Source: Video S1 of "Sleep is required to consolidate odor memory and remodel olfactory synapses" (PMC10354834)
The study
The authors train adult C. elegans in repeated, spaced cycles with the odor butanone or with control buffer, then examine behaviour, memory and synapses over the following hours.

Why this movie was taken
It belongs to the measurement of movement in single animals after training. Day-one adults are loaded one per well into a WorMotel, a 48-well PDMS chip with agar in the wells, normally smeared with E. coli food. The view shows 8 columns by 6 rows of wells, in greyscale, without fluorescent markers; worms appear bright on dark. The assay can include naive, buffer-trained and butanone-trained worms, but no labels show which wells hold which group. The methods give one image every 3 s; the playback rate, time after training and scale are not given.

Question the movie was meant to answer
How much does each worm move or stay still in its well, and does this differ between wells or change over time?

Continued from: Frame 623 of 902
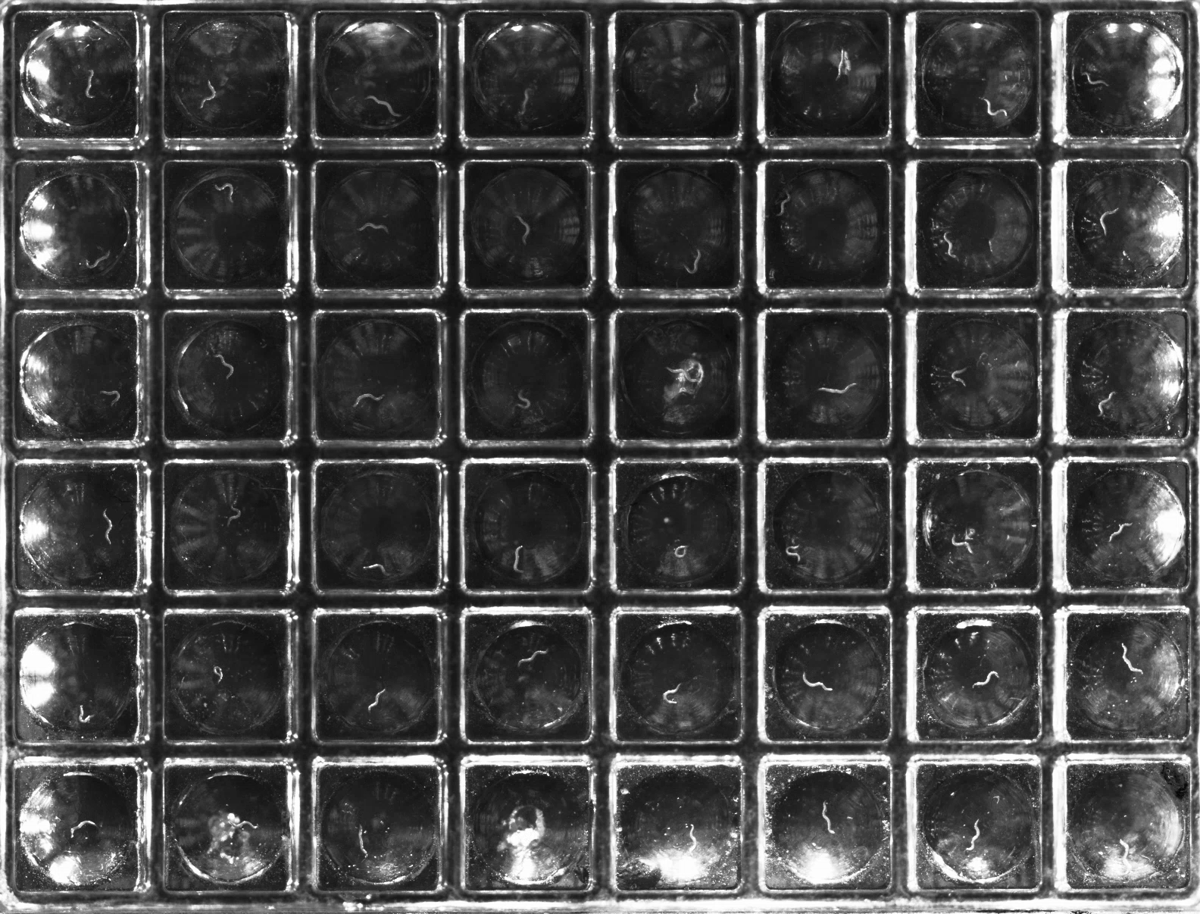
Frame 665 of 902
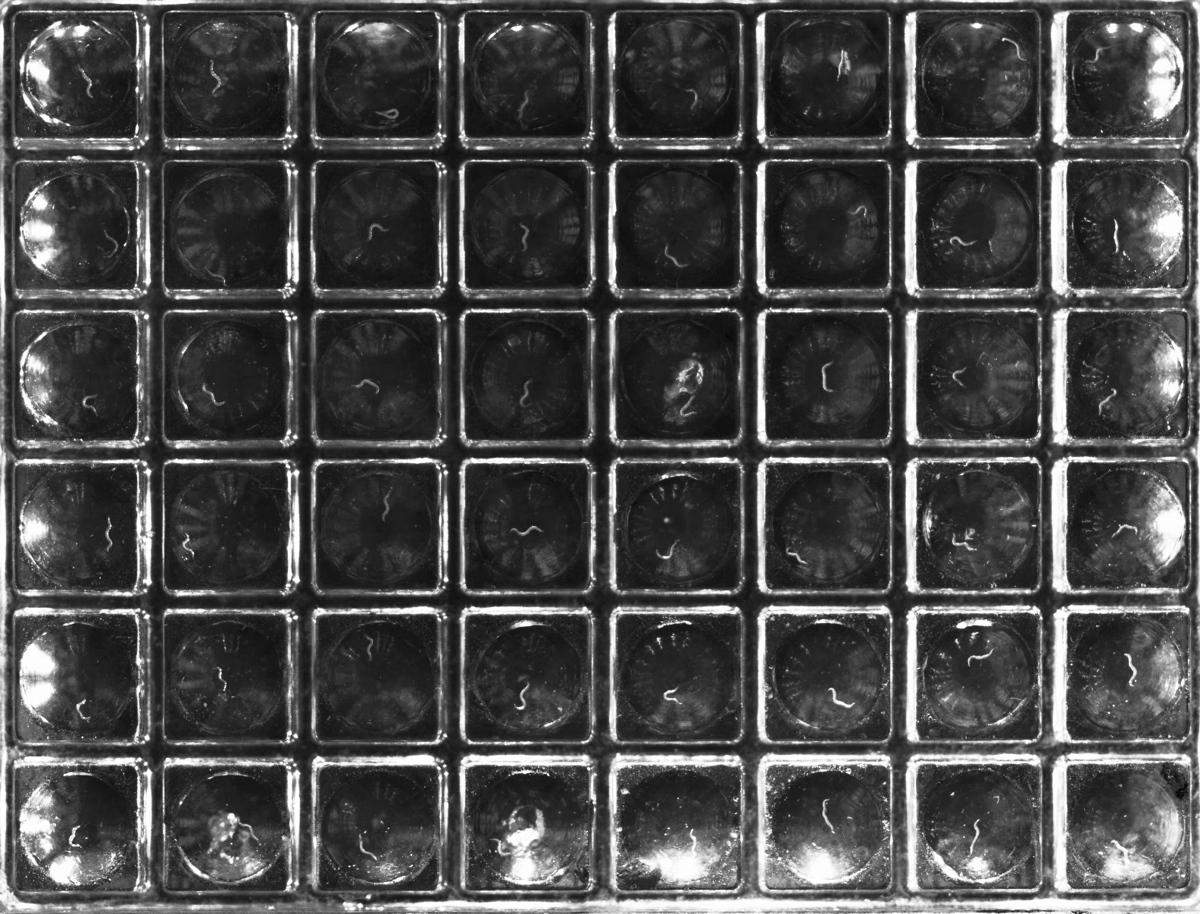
Most wells keep alternating between rest and travel. The second worm of the fifth row relaxes its long coil into a hook and then a shallow S without leaving its place. Its muscles could still unbend it, so the coil looks more like a resting or local posture than a failed turn.

The third worm of the fourth row instead closes loops briefly, opens and runs up its well, as expected of omega turns. The third of the fifth row, once my strongest sleep candidate, loops low in its well, runs to the top in under half a minute, if frames are 3 s apart, and then holds nearly one posture there. Its motor circuit can thus produce a fast run and drop back to low output almost at once. The second of the fourth row still roams between curls.

The first worm of the fourth row and the fifth and sixth of the bottom row hardly change over about two minutes; sleep or dwelling fits. The seventh of the fourth row, which kept returning to its bright spot, now holds nearly one posture there. The fifth of the third row extends partly out of its bright patch, so any retention is incomplete.

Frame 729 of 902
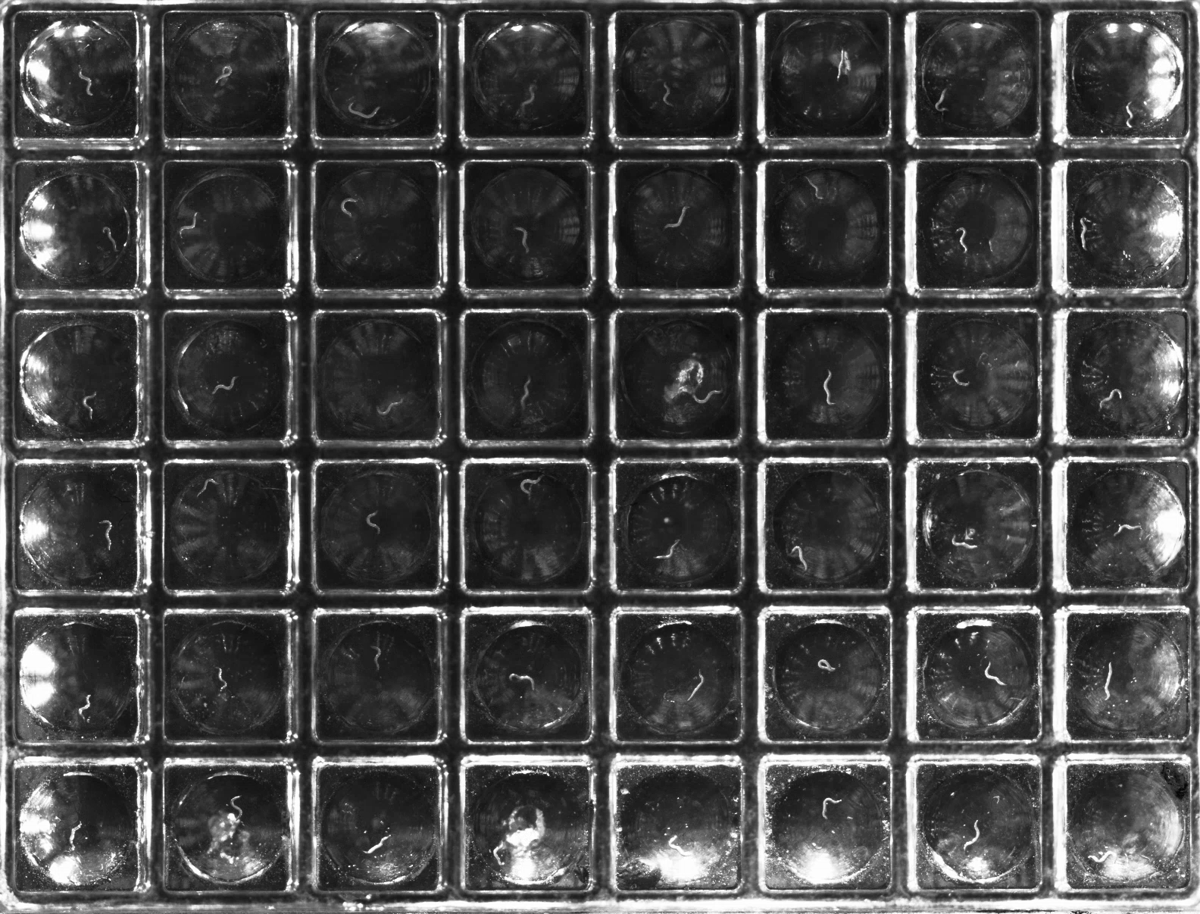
Quiet and active states again replace each other within single worms, with no sign that the wells switch together. The seventh worm of the fifth row shifts and re-bends, holds a loop for about half a minute, if frames are 3 s apart, then opens and heads off another way. The loop redirected it as an omega turn would, but lasted longer than one usually does. Its eighth neighbour goes the other way: it hooks, moves lower, then nearly stops for the last minute or so, so its motor output has dropped to rest or dwelling.

The third worm of the top row stays looped for over a minute before uncurling and moving, too long for a simple omega turn. The fourth of the fourth row reaches the top of its well late, while the sixth of the bottom row, a sleep candidate, finally hooks in place.

The sixth worm of the top row has lain unchanged against its bright patch for about ten minutes, equal to its opening rest. The second worm of the fifth row keeps its shallow S, and the third has settled after its run. The seventh of the fourth row stays at its bright spot with only slight re-bending, so quiescence there fits as well as food-linked dwelling.

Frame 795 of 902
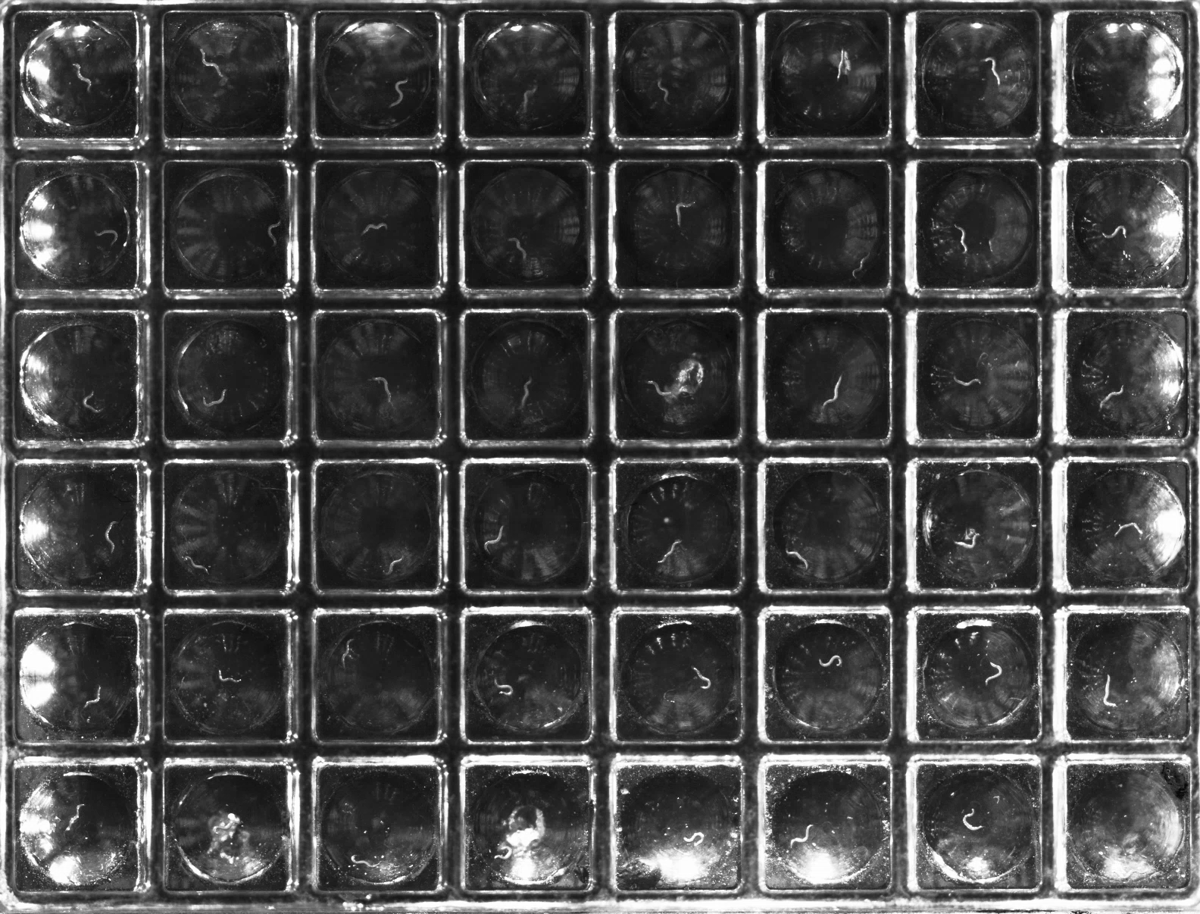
Activity again diverges between neighbouring wells. The fourth worm of the fourth row roams through most of its well, curling mid-run before heading upward and then back down the opposite side, so its motor circuit is probably alternating runs with sharp reorientations. The sixth worm of that row shifts early, then keeps nearly one place and posture for about two minutes, if frames are 3 s apart. Sleep fits, but so does dwelling.

The sixth worm of the fifth row opens its loop and then re-bends locally, closer to dwelling than to a run. Its eighth neighbour stays almost straight until late, then bends sharply in place, so its low motor output was reversible.

The fourth worm of the third row barely changes and is now a strong quiescence candidate. The seventh of the fourth row stays at its bright spot, while the fifth of the third row crosses its bright patch without leaving it, consistent with local retention. The eighth worms of the top and bottom rows cannot be scored at the end, as bright agar may hide them.

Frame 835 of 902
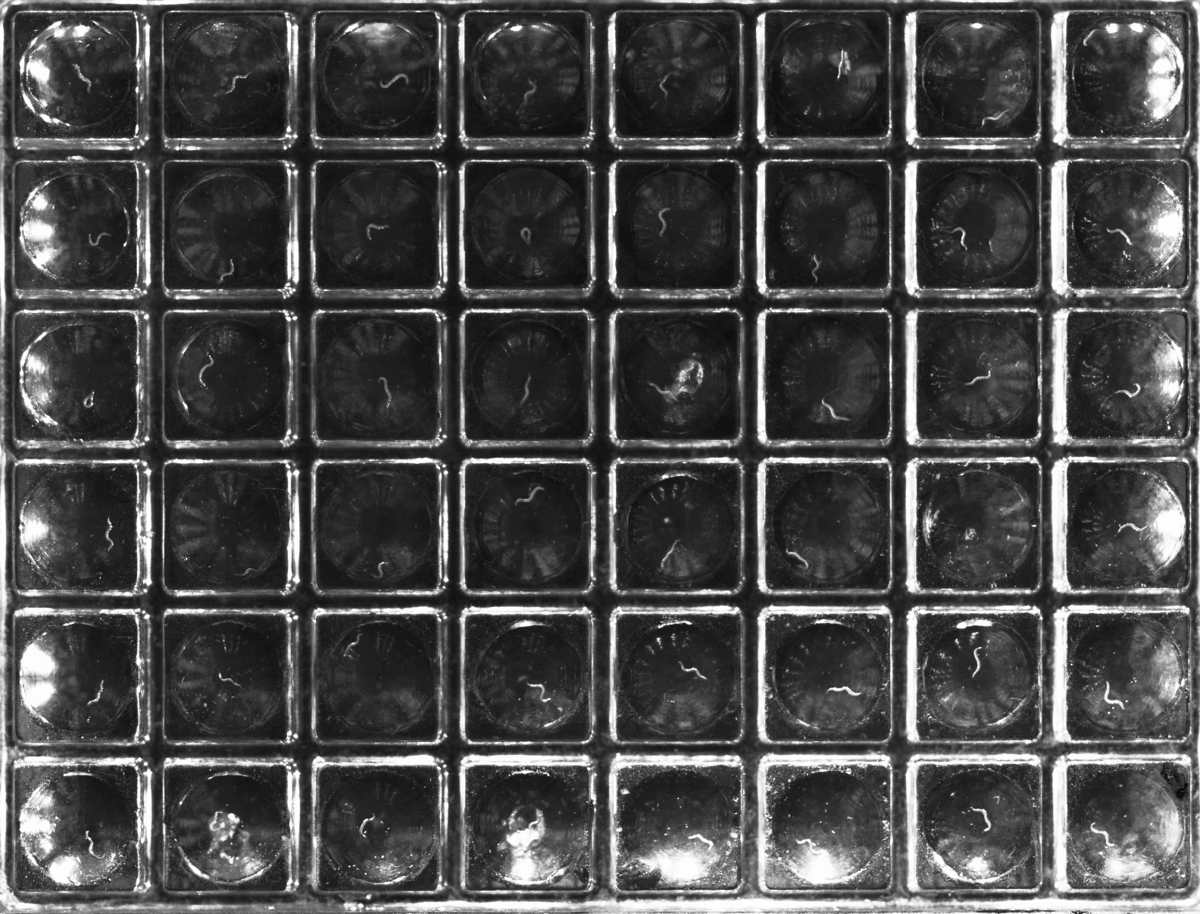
The seventh worm of the fourth row breaks its long stay at the bright spot. It re-bends there, stretches out toward the well's side, and is then no longer identifiable, probably at the wall or lost in glare. Its motor circuit could still drive departure, so the low output was reversible, and any food-linked retention was temporary.

The sixth worm of the fifth row, last dwelling, loops, opens and loops again almost in place, then runs to the well edge and back inward. Repeated reorientation gave way to sustained locomotion. Its seventh neighbour also bends tightly low in its well before running upward. The eighth worm of the bottom row reappears and travels, so its earlier absence was concealment.

The sixth worm of the fourth row and fourth of the third keep nearly the same place and posture for another two minutes, if frames are 3 s apart, which strengthens their quiescence case. The fifth of the third also barely changes at its bright patch, but arousability remains untested.

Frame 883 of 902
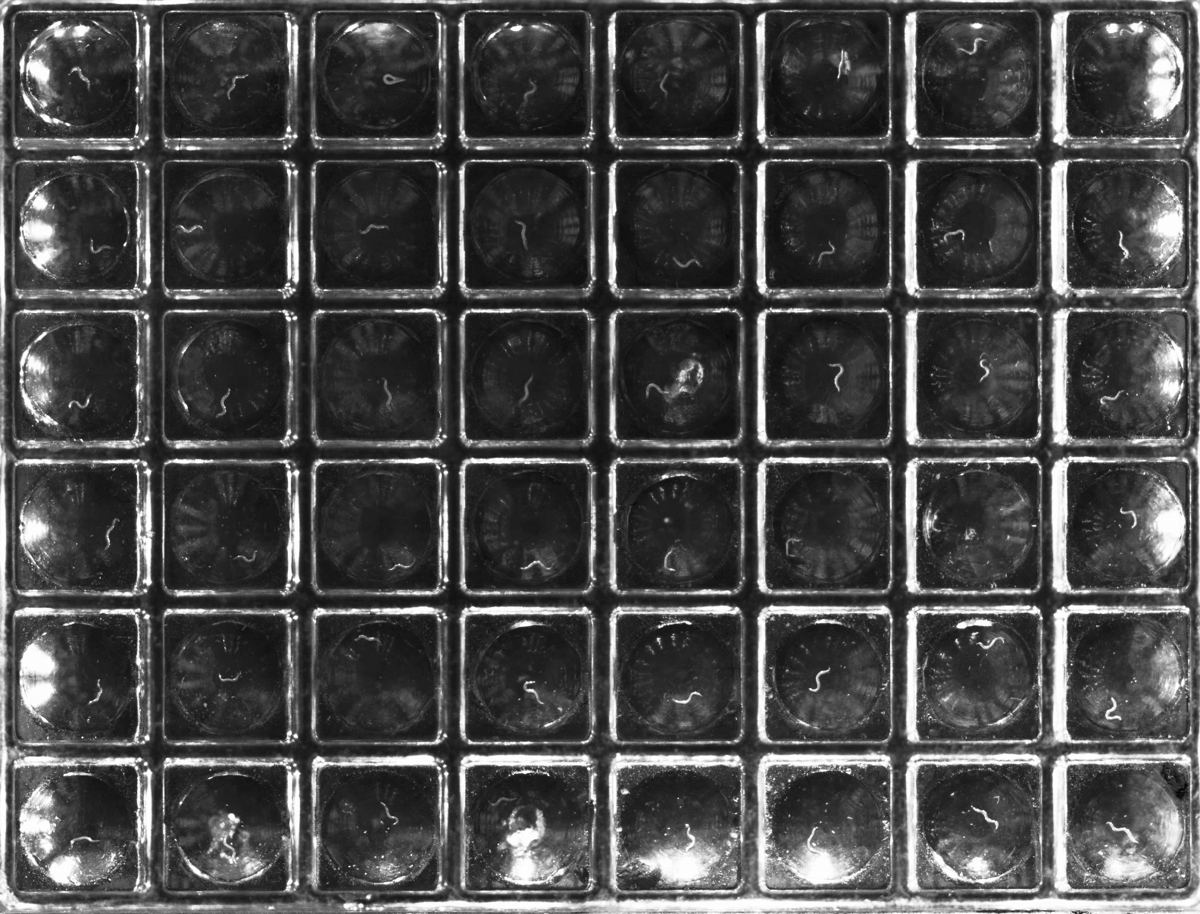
Quiet worms split again, some re-entering movement while others keep low motor output. The sixth worm of the fourth row, a strengthening quiescence candidate, bends sharply into a hook and then holds it at the well edge for more than a minute and a half, if frames are 3 s apart. A brief arousal between two rests would fit, as would a posture change during dwelling. The fourth worm of the second row stays looped for a similar time, too long for an omega turn, then opens into an S.

The fourth worm of the third row still keeps its place but hooks one end at times in the second half, weakening its case for sleep. The fourth of the top row keeps its place and posture, and the sixth of that row is still unchanged against its bright patch, so both remain consistent with sleep. The fifth of the fourth row re-bends late without travelling.

The sixth worm of the fifth row travels, looping and reopening as it goes, probably with turns. The seventh of the top row and the second of the second row roam most of their wells, so the states remain independent.

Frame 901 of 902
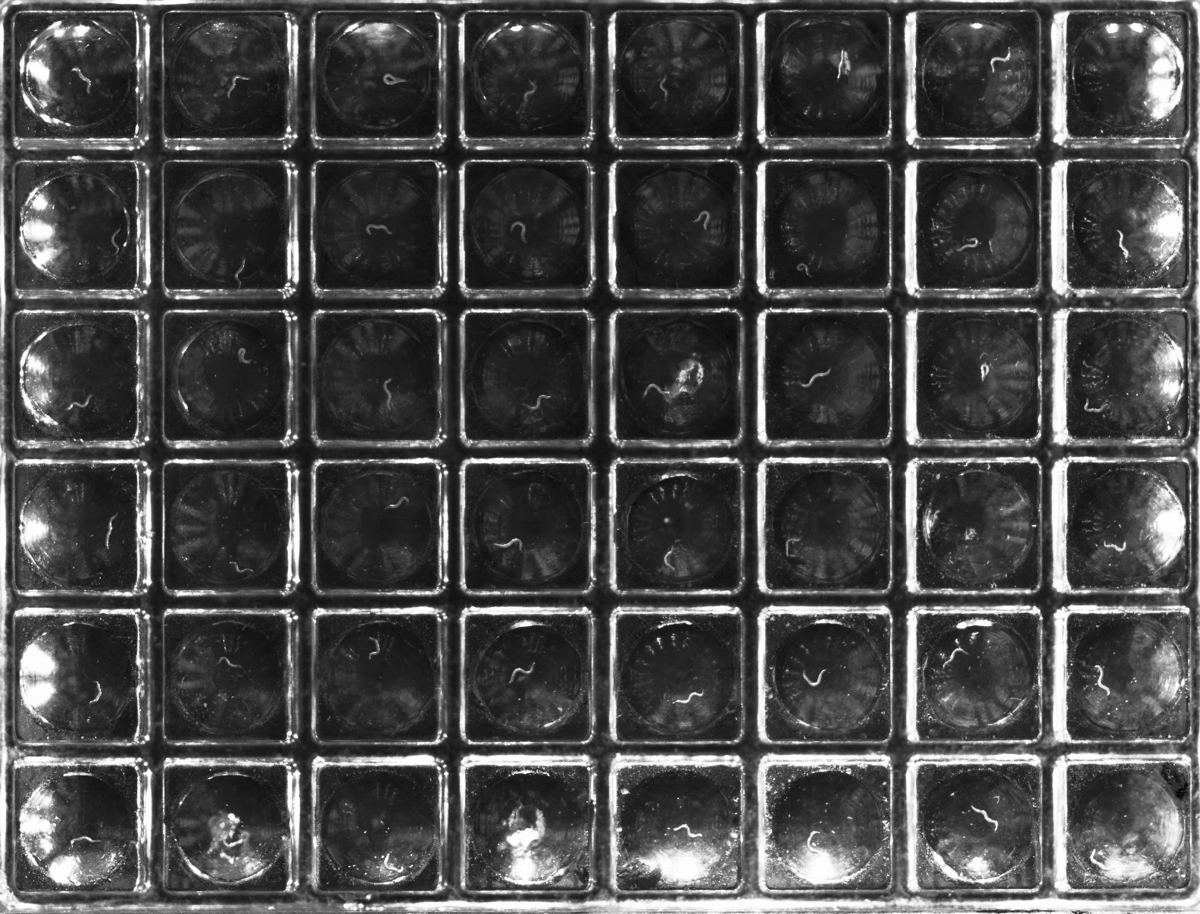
Rest and activity still differ between wells to the end. The fourth worm of the third row, one of my most persistent quiescence candidates, hooks early, then shifts lower and re-bends. Its motor circuit could therefore still drive movement, making its quiet reversible, as in sleep or a long dwell.

The seventh worm of the fifth row closes a loop briefly, opens and crawls to the other side of the upper well, probably an omega turn. Its eighth neighbour holds a looped end slightly longer before running up. The fifth worm of the second row re-bends low in its well, then runs about a third of the well's width in the last 12 s, if frames are 3 s apart, showing how abruptly locomotion can start. The fourth of the fourth row roams.

The sixth worm of the fourth row swings one end out of its hook and back without travelling, which looks like a brief arousal in place. The fifth of the third and the seventh of the bottom row barely change, but under a minute adds little. The sixth of the top row ends after about 19 minutes without detectable movement, the longest stillness here, and its end is not seen. Elsewhere stillness is mostly intermittent and reversible; without group labels, its link to butanone training remains untested.

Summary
Each worm crawls when motor neurons send alternating dorsal and ventral bends along body-wall muscle; interneurons are known to select runs and turns, and the sleep-active neuron RIS can halt both locomotion and feeding (PMC6736843). At 3 s per image, the interval on the clock of another movie of this study, the movie covers about 45 min. Worms were already in different states by frame 35 (under 2 min). The sixth worm of the top row did not move until about frame 211 (10 min), then re-bent, crawled to a bright patch by about frame 391 (20 min), and lay against it without detectable movement from frame 519 (26 min) to the end. The third of the fifth row kept its place, with small re-bends, from about frame 180 until shortly before frame 501 (25 min), then crawled away. The seventh of the bottom row was quiet from about frame 390 through 567 (28 min) and re-bent by 623. Meanwhile the seventh of the top row, the second of the second and the fourth of the fifth hardly ever stopped. Most quiet worms later reactivated, so most stillness was reversible, as sleep, dwelling and pauses all are.

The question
Partly. Movement differs strongly between wells: over 6 s steps, a simple frame-difference score finds the sixth worm of the top row moving in about a fifth and the three constant movers in nearly all. It also changes within a worm: compare the third worm of the fifth row at rest (frames 415–459) with its later runs (by 501 and near 650). About 28 of the 48 wells have at least one unbroken still bout of a minute or more; most last one to four minutes, the longest about 19. The quiet share is similar in the first and second halves (about 24% and 27% of steps), and wells do not switch together. Bright agar hides some worms, so a few still bouts may be concealment. The seventh worm of the second row lay beside a mark until about frame 420, so its early stillness cannot be scored. Sleep is unproven, and training effects cannot be tested without group labels.

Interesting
1. The fourth worm of the second row travels for the first six minutes, then from about frame 120 to the end keeps nearly one place, apart from a small excursion near frames 780–800, while often changing posture. It may be dwelling, or sleeping with brief arousals. Confidence is high for the limited displacement, low for the cause. Imaging pumping and RIS calcium, with an arousal stimulus, would separate these.

2. Some worms stay curled for half a minute to two minutes, longer than an ordinary omega turn (second of the fifth row, about 583–623; fourth of the second, 835–873; third of the top row, 673–697). This could be a resting posture or local feeding. Confidence is moderate, since these loops persist in every sampled view, 6 s apart. Faster imaging with head–tail tracking would test it.

3. Two worms are held at bright spots. The seventh of the fourth row repeatedly returns to one, then leaves near frame 815 while the spot remains; the sixth of the top row reaches another and stays to the end. Food or surface texture could retain them, or, in the second case, injury could prevent movement, since it is not seen to wake. Confidence is low from two worms. Placing bacterial or inert patches in many wells, with a touch at the end, would test this.

